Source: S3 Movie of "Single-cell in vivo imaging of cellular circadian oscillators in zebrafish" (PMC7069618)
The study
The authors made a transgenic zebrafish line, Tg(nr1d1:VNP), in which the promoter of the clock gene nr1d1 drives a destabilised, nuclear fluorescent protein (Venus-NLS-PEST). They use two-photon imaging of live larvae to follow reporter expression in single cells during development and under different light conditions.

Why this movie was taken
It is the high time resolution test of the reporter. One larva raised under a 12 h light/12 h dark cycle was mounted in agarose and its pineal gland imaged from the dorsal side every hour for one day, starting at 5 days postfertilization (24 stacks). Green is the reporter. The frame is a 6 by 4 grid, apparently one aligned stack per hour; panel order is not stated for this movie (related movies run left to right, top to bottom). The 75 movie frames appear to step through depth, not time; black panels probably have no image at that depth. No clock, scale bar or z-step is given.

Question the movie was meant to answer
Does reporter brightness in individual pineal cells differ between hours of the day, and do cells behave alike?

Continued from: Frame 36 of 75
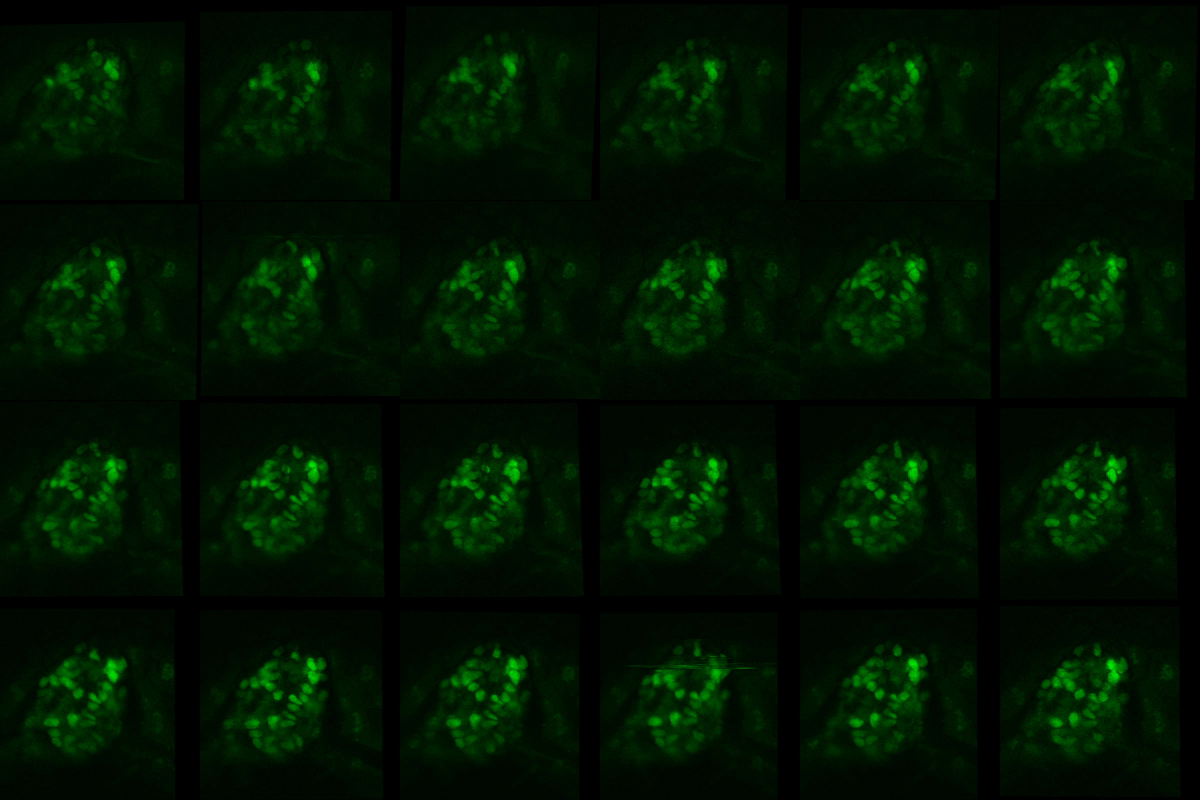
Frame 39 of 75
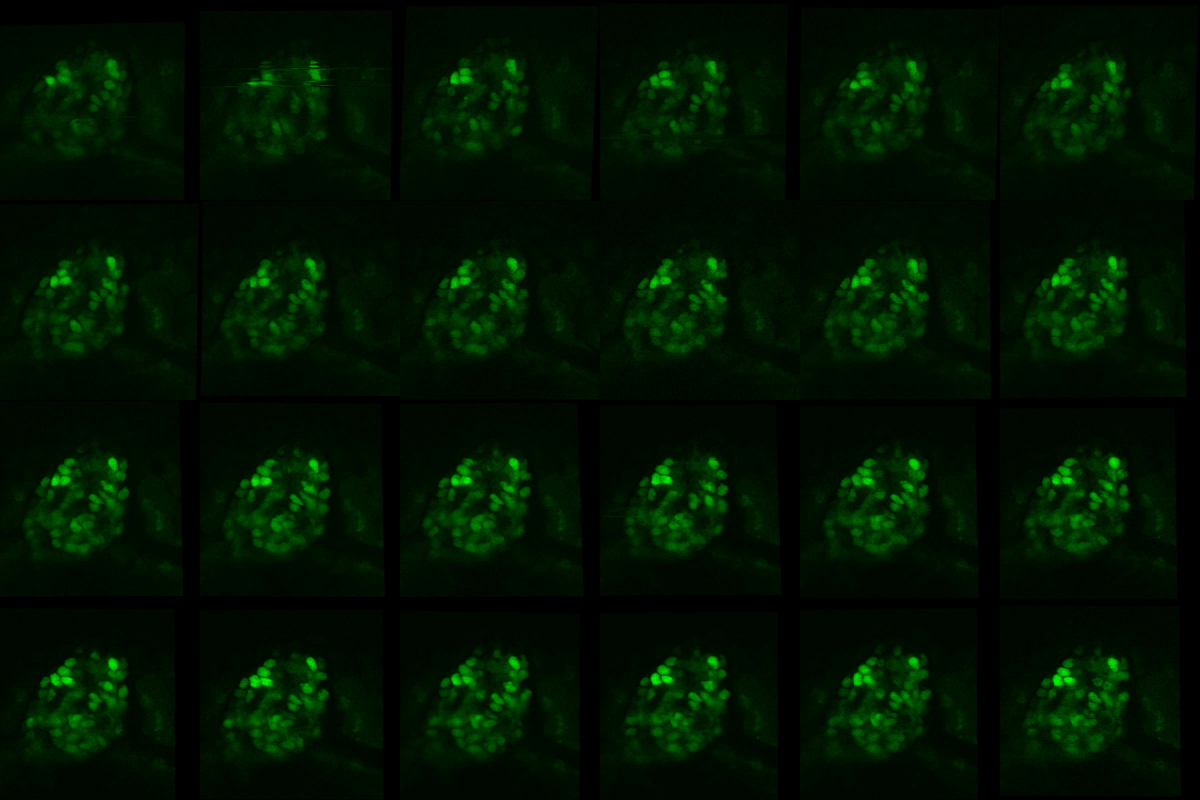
Pineal cells with high Venus signal now occupy both flanks of the narrow end. A compact group on the flank opposite the earlier bright cluster has come into full section and matches or exceeds it at most hours. I was therefore wrong to treat strong nr1d1 promoter activity as a feature of one flank. Between the two groups the tissue stays dim, and the slender row is giving way to rounder nuclei, probably because the plane cuts the epithelium at a different angle.

The new group is prominent even in several top-row panels, where nuclei in the broad body remain weak. These cells probably keep a higher baseline, so cells may share a rhythm yet differ in level. The display is not saturated, so the group's smaller contrast between rows is probably real: it brightens from the top row to the bottom by roughly a third, while a typical broad-body nucleus here gains well over half.

The bottom-row panel distorted earlier now resembles its neighbours, while one top-row panel is torn; both fit brief larval movement. Phase differences remain unproven.

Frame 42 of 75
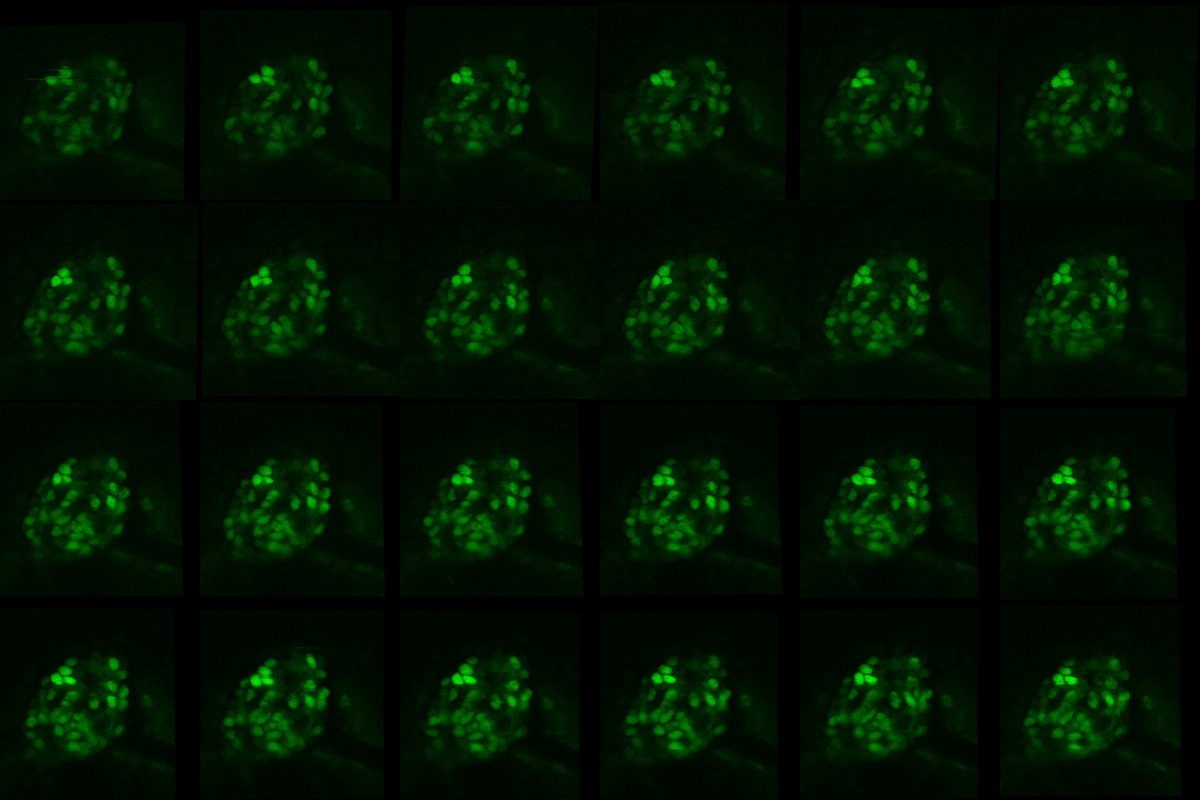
The pineal's broad body now resolves into many separate reporter-positive nuclei, so a large share of its cells carry an active nr1d1 promoter, not just the bright narrow-end groups. Rounded nuclei line the rim and surround dark pockets at nearly every hour. The pockets could be photoreceptor cytoplasm and outer segments, unlabelled cells or small cavities; a nuclear reporter cannot distinguish them. Recognisable groups keep their positions across the hours, so the cells probably stay in place long enough to follow individually.

The compact flank group stays bright, whereas the leading nucleus on the opposite flank is waning with depth. Most broad-body nuclei have sharpened in the top row too, yet they remain clearly dimmer than their lower-row counterparts: for nuclei near their middles, typical brightness above background rises about 1.6-fold from the first row to the last. This supports a shared change in promoter activity. The first panel and one second-row panel are distorted, probably by movement, and should not be compared. Phase differences remain unproven.

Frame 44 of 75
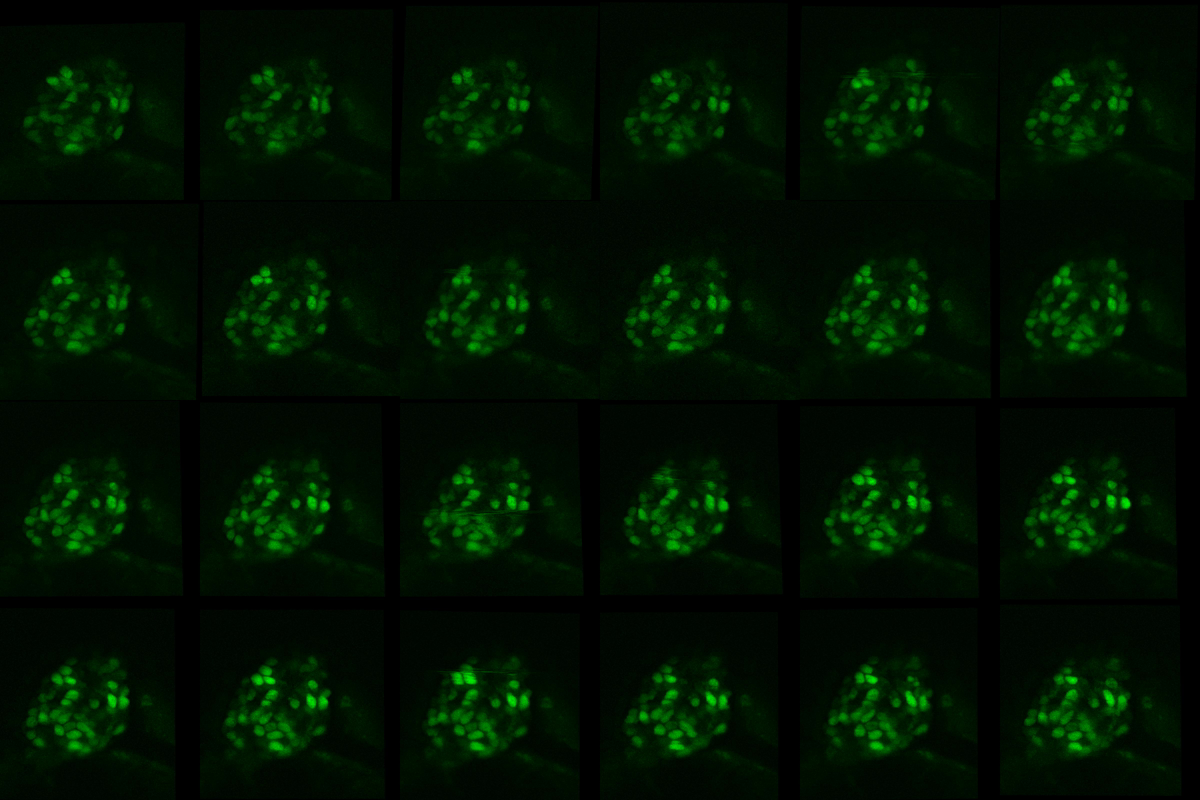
Pineal cells with strong Venus signal now appear well beyond the narrow end. A pair of adjacent nuclei partway down the flank opposite the compact group stands out at nearly every hour, and nuclei along the broad rim have sharpened with depth. The compact group is meanwhile waning in many panels as the plane leaves it. I had tied high nr1d1 promoter activity too closely to the narrow end; high-expressing cells are scattered through the gland, which could reflect different cell types or individual differences in level.

The flank pair is a useful matched landmark: it is recognisable in all four rows, yet generally dimmer in the top row than in the lower two, and both cells appear to follow the same trend. This supports a shared hourly change in promoter activity, although peak depth and signal collection may still differ. Brief streaks in several panels probably reflect movement, so affected nuclei should not be compared. Separate phases remain unproven.

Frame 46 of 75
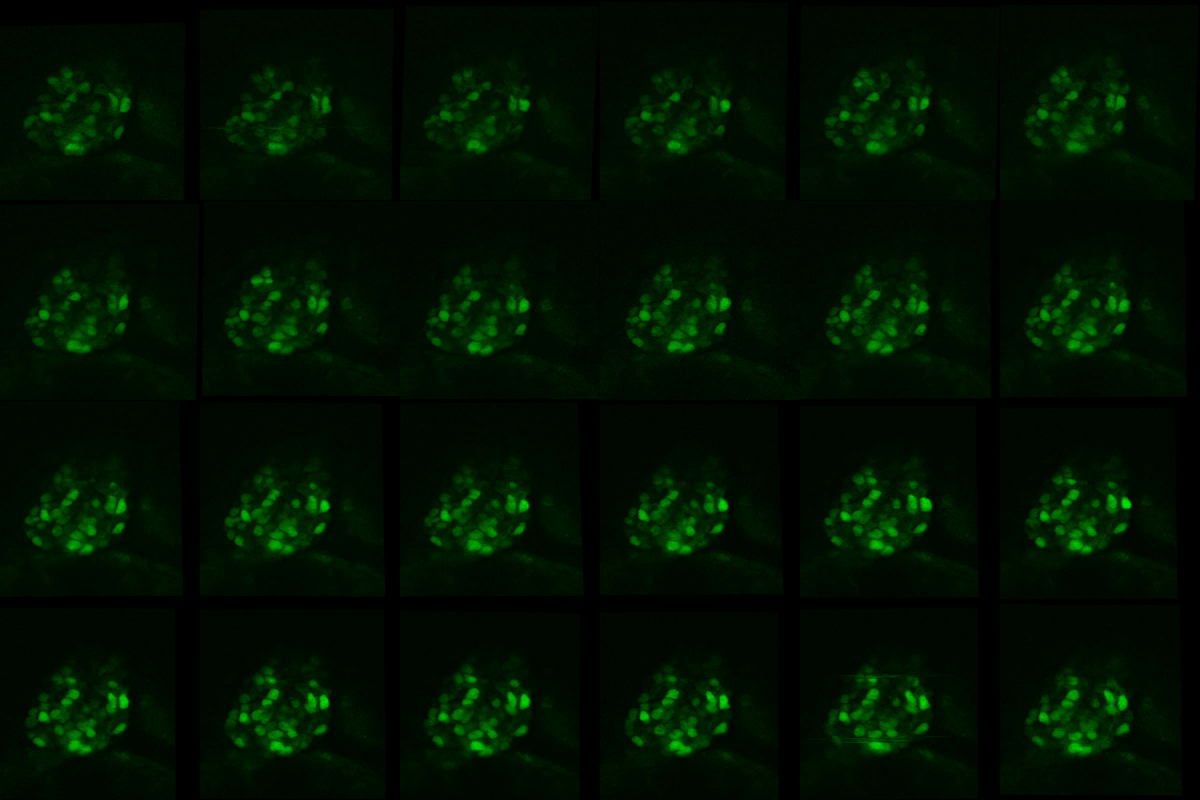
The pineal's narrow end is ending as a cell layer, while the broad body still holds many Venus-filled nuclei with dark pockets between them. The compact high-expressing group, bright two planes ago, fades at nearly every hour. Because this happens together across the day's stacks, it marks the lower edge of those cells rather than falling nr1d1 promoter activity. The flank pair's outer nucleus and a small cluster at the base now stand out instead, adding to the evidence that high expressers are scattered.

The compact group leaves the plane at similar depths in all rows, so the stacks are well matched here. Even so, nuclei near their middles are nearly twofold brighter in the lower two rows than in the top row, which favours a shared hourly change in promoter activity over focus. In some top-row panels the pair's outer nucleus clearly outshines its partner. The inner nucleus reached its brightest plane two or three planes higher at most hours, so this imbalance reflects depth; both cells still share the rise from the top row to the lower rows.

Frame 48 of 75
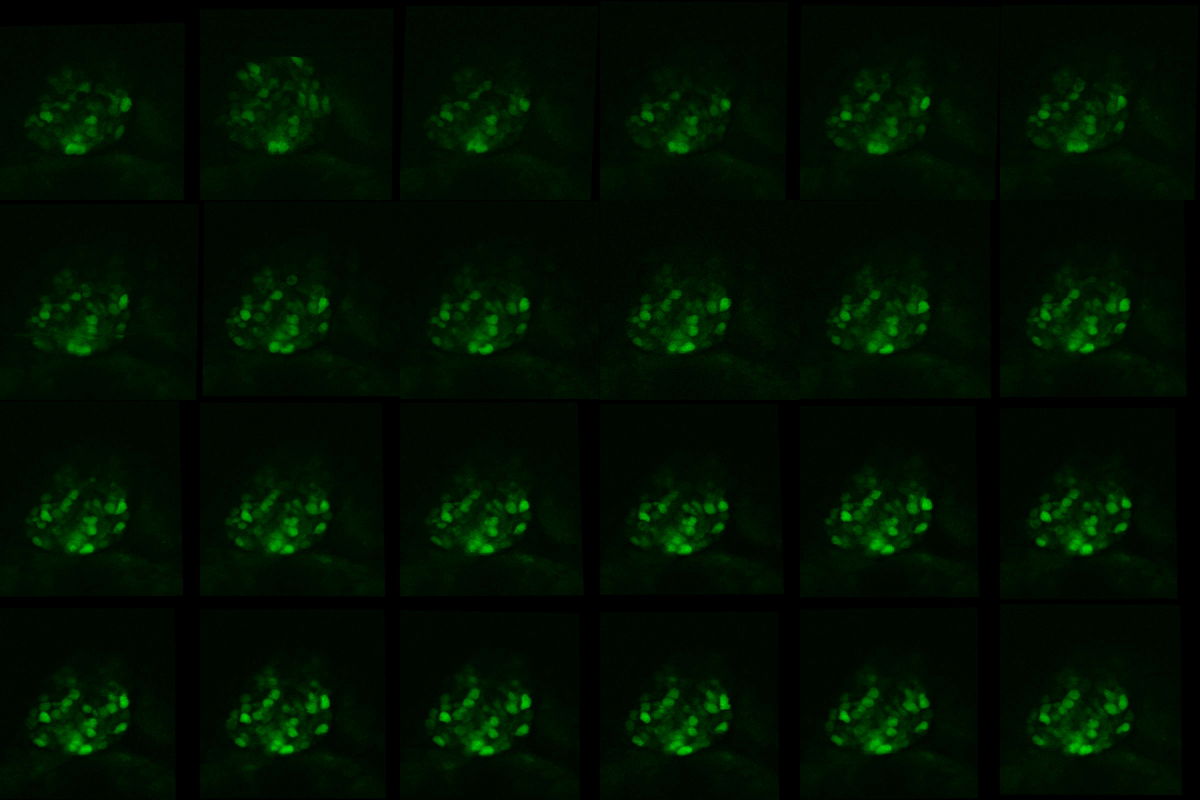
The pineal's reporter-positive layer is narrowing to its broad body: nuclei at the narrow end have dropped to a faint haze at nearly every hour, while the basal cluster stays bright. Hazy signal just inside that cluster probably comes from Venus-filled nuclei slightly deeper. Because the loss again occurs in stacks from across the day, it reflects the gland's shape rather than clock-driven repression of nr1d1.

In several lower-row panels the flank pair's inner nucleus fades before the outer one, reproducing the imbalance seen in the top row and confirming that it was depth. The stacks match within about one plane here, yet the basal cluster, well in focus, is roughly a third weaker in the top row than in the lower two. Its dimness there is therefore more likely lower promoter activity than focus.

In the second top-row panel, nuclei reappear toward the narrow end and the gland's outline abruptly enlarges, probably because the larva moved, so that hour cannot be compared here.

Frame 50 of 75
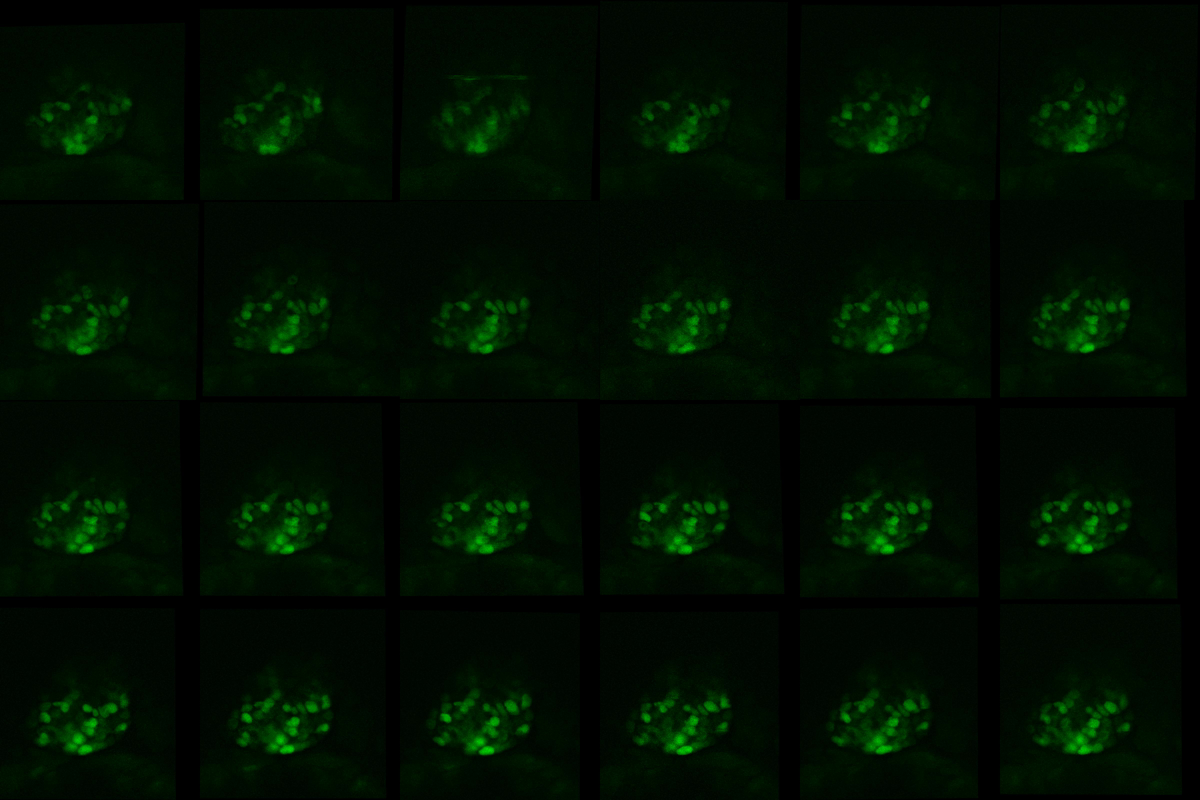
The pineal's reporter-positive cells now form a rim around a dark interior. Slender nuclei have come into plane beside two rounder ones on the flank that held the bright pair, and they fan inward at most lower-row hours. Such radial packing again fits an elongated epithelium, but the dark interior is not evidence of a cavity: the photoreceptors' own cytoplasm and processes, or unlabelled cells, could fill it. The bright outer nucleus there fades as these neighbours appear, which is a change of depth rather than nr1d1 repression.

Haze inside the basal cluster is resolving into separate nuclei, supporting my guess that Venus-filled cells lay just below. The cluster is easy to recognise in all rows but, like the rim nuclei, is dimmer in the top row, so the hourly difference extends across the gland instead of being confined to one set of cells.

A small ring-shaped body near the fading narrow end shows at a few hours. It could be a nucleus with Venus excluded from its centre, but its identity is uncertain. The second top-row panel has regained its usual outline, supporting brief movement; the third is now distorted.

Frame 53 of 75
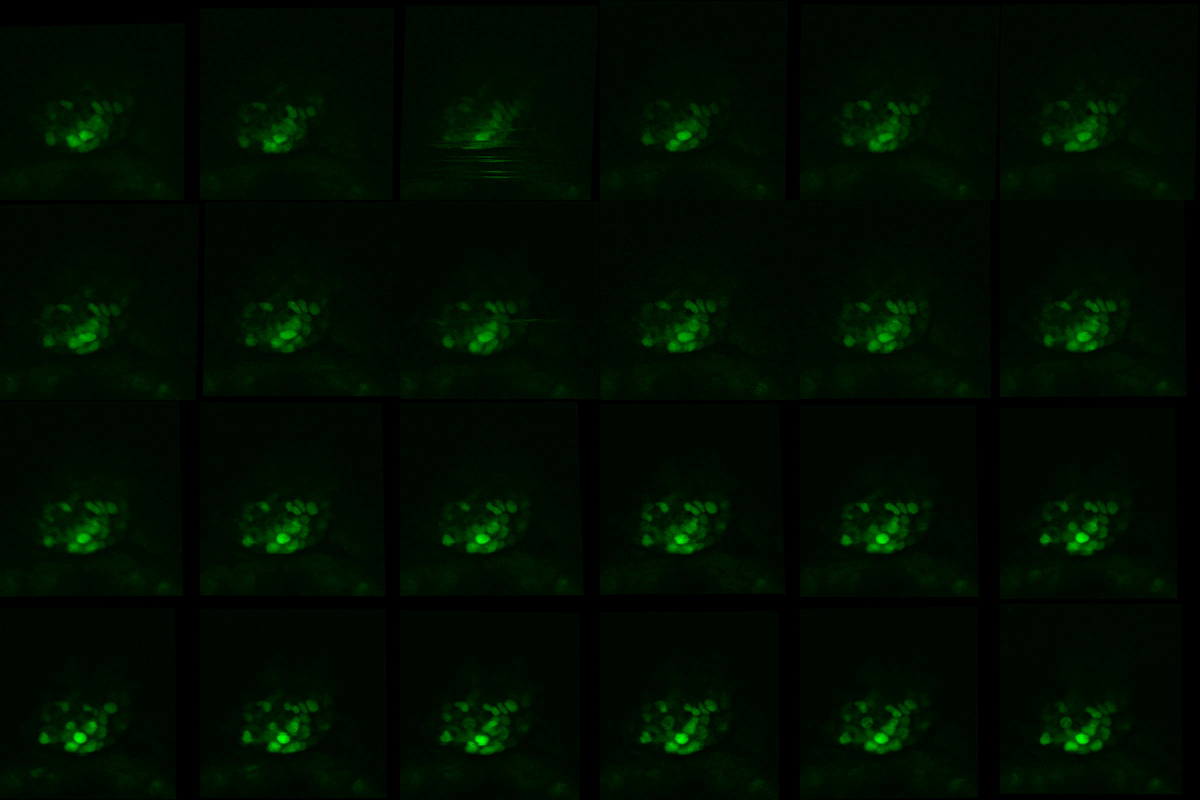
The pineal's basal region contains an especially strong nr1d1-reporter cell just inside the earlier basal cluster. Its rounded nucleus has emerged from the haze and now outshines nearly all its neighbours in the lower two rows, confirming that Venus-filled nuclei lay deeper. Another nucleus at the basal corner sharpens too, while much of the outer rim fades as the gland narrows with depth.

The inner nucleus can be recognised in every row but is much weaker in most of the top row, even though nearby nuclei are visible there. That again fits lower promoter activity in those hours. However, it stood out a plane or two earlier in the lower rows, so the upper stacks may not have reached its middle; its peak through depth is the fair comparison. If the gap persists beyond that of its neighbours, this cell may cycle with larger amplitude.

The slender flank nuclei persist beside dark spaces, still consistent with an epithelium. The third top-row panel recovered briefly, then distorted again, suggesting repeated larval movement.

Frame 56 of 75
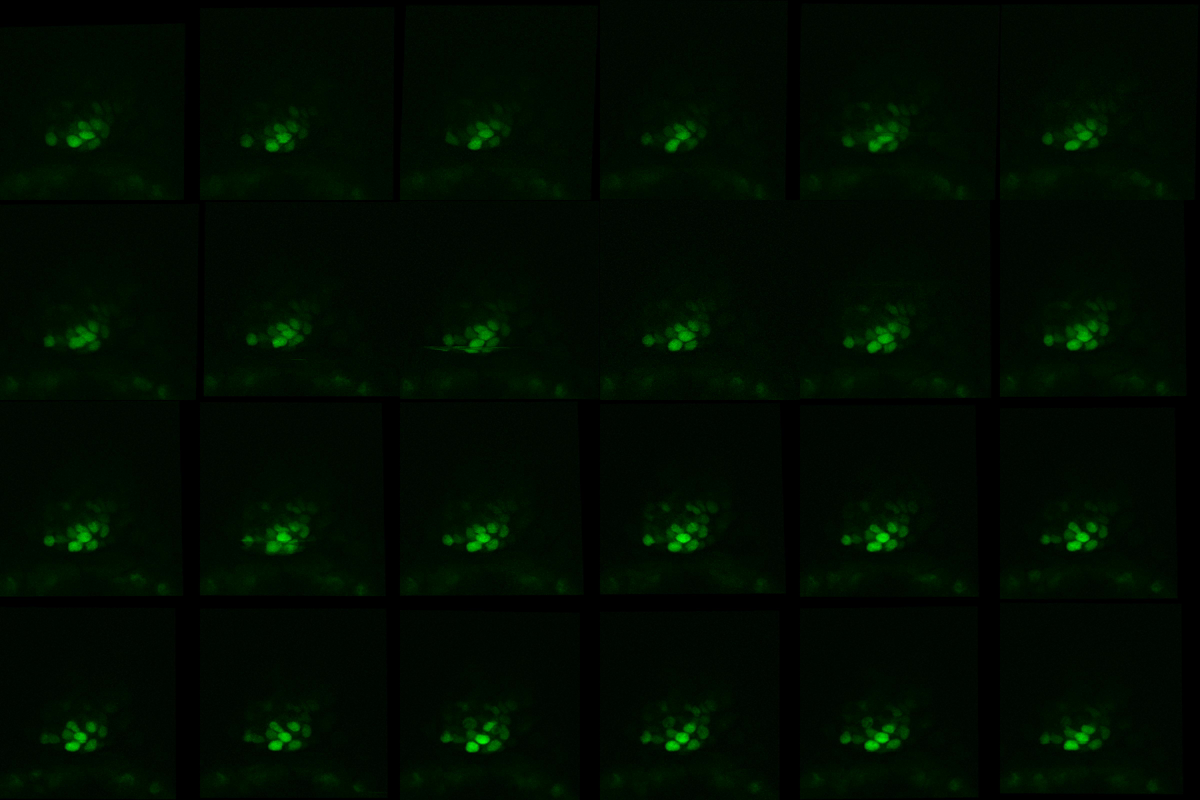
The pineal's deep reporter-positive cells now form a compact basal cluster. The slender flank nuclei and dark interior have faded together at nearly every hour, so the gland has tapered below that part of the epithelium; this is not nr1d1 repression. Rounded nuclei surround the strong inner cell like petals, while one nucleus sits apart at the basal corner, confirming it as a separate cell.

The inner cell has now been cut through its middle at every hour, and the test I set can be made. Taken at its brightest plane, it is about 1.5-fold stronger in the bottom row than in the top, so missed depth is not the explanation. That is no larger than the rise in other pineal nuclei, so it does not cycle with exceptional amplitude. Its timing may differ, however: if the panels run in time order, it stays nearly level for about twelve hours and then steps up over the next few, whereas a bright nucleus of the basal rim climbs steadily through the first half. Cells may therefore share the rise in promoter activity without sharing its exact course.

Weak patches in the tissue beyond the gland's base recur at all hours, probably autofluorescence or low-expressing brain cells.

